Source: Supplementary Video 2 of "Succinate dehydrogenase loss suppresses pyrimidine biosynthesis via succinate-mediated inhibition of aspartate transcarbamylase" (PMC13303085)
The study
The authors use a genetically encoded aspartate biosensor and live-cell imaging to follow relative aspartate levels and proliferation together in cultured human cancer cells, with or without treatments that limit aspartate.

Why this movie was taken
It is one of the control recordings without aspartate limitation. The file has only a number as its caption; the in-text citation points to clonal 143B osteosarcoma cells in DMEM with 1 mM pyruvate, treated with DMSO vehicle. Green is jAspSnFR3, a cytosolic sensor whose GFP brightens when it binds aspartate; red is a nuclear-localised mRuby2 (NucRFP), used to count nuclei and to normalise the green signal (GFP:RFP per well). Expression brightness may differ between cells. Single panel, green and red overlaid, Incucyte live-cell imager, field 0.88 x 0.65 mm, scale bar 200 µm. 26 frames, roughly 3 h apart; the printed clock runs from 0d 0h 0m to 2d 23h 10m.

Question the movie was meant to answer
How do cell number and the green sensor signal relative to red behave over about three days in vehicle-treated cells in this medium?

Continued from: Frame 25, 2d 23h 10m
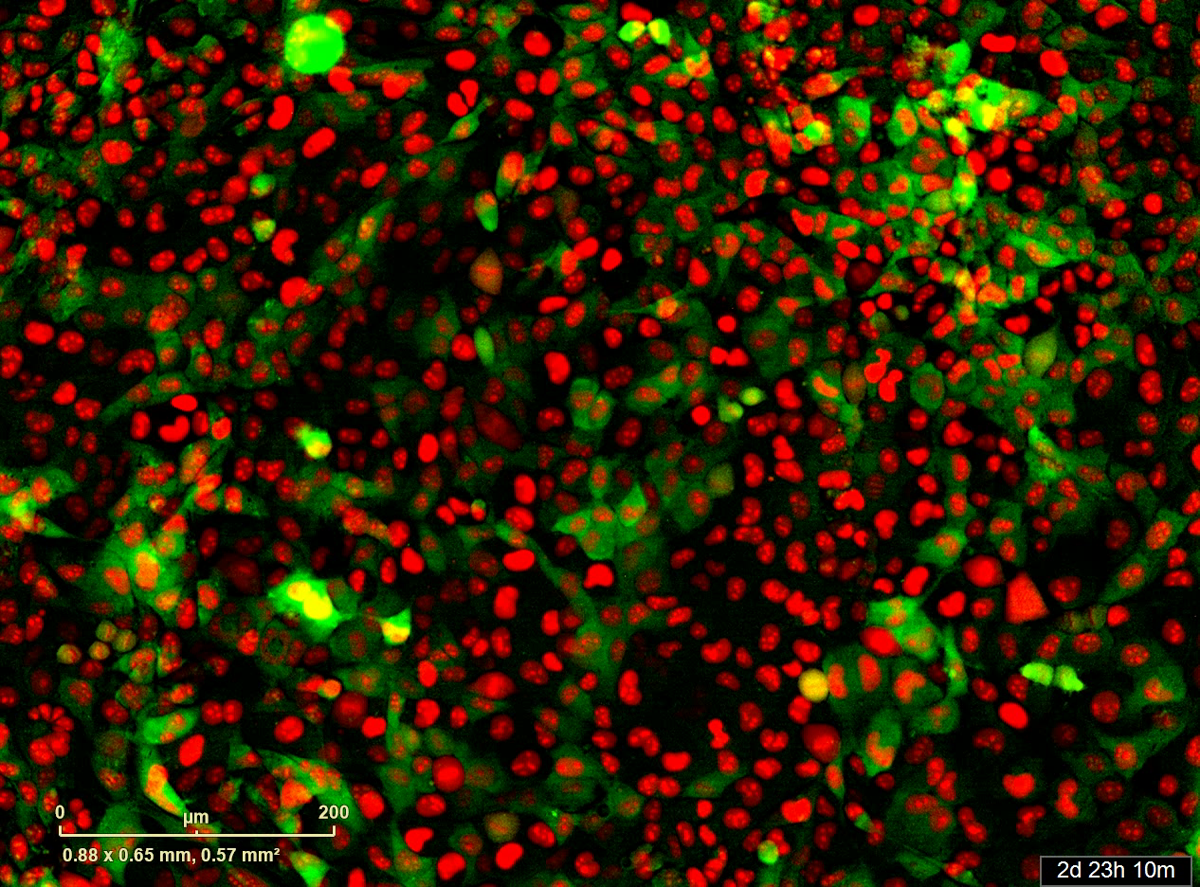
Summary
Proliferating 143B cells need aspartate for protein and nucleotide synthesis and generally make most of it themselves; pyruvate helps regenerate the NAD+ this requires. Here, vehicle-treated cells multiplied for three days. About 40 NucRFP nuclei at 0 h became roughly 180 by 1d 11h, 400 by 2d 2h, and 900 by 2d 23h. That is a net doubling time near 16 h overall and about 13 h through the second day, if migration balances. Followed families divided about every 12 h, which fits. Cells repeatedly rounded, mixed NucRFP with cytosolic sensor, divided and respread as motile daughters. They colonised the lower culture first, then the upper gap, which was nearly closed by 2d 14h. After that, net growth slowed and the lower field was almost level, although mitosis continued to the end. Scattered blebbing and nuclear fragmentation, more conspicuous around 2d 17h, indicated background death that never outweighed division. jAspSnFR3 usually rose as cells compacted and fell as they spread. Sensor-positive cells dimmed over the first day and then held steady.

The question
Cell number rises strongly, close to exponentially until about 2d 14h, then more slowly as the field fills; overlap makes the late counts minimum estimates. The displayed jAspSnFR3 relative to NucRFP is not constant: summed over the field it falls more than threefold, mostly before 2d 11h, then stays level. NucRFP per nucleus is steady, so the fall is in sensor signal per cell. It need not be a fall in aspartate: sensor-positive cells hold their brightness from about 20 h onward, while the share of nuclei with detectable sensor beside them drops from about half to under a third by 2d 8h, before crowding blurs it. Flattening, clipping and background subtraction also weigh on it, and a modest aspartate decline is not excluded. In three companion recordings (Supplementary Videos 3 to 5) nearly all cells lose their sensor signal within about a day and far fewer nuclei accumulate; nothing so severe happens here. Calibrated well-level ratios are needed, and this control alone cannot show that aspartate sets growth rate.

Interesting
First, sensor-poor and sensor-rich cells persist as neighbouring families despite the clonal label (1d 11h to 2d 23h), and the sensor-poor share grows. Heritable silencing or mixed founders could explain this, and it biases the ratio downward. Heterogeneity is certain, its inheritance likely. Track lineages, then sort and reculture both classes.

Second, brightening does not always have one cause. The lower-left family brightens at mitosis while its summed sensor stays about the same (1d 11h to 2d 11h), as thickness predicts. The giant upper-left cell instead gains at least threefold in summed sensor between 2d 5h and 2d 14h. That could be more sensor protein, more aspartate, or dim flat margins lost to background subtraction earlier. I am fairly sure of the contrast, unsure of the cause. Compare a binding-dead sensor and a cytosolic reference fluorophore by confocal imaging.

Third, related cells seem to divide nearly together: the central sisters around 17 h, and the lower-left four around 2d 11h, about 12 h after their previous division. Strongly NucRFP-positive cells also divided near 6, 18 and 30 h. Inherited cell-cycle timing could explain this. I am moderately sure of the synchrony and of a cycle of 12 to 15 h, less of individual identities at three-hour sampling. Image every ten minutes with a FUCCI reporter and compare sisters with unrelated neighbours.

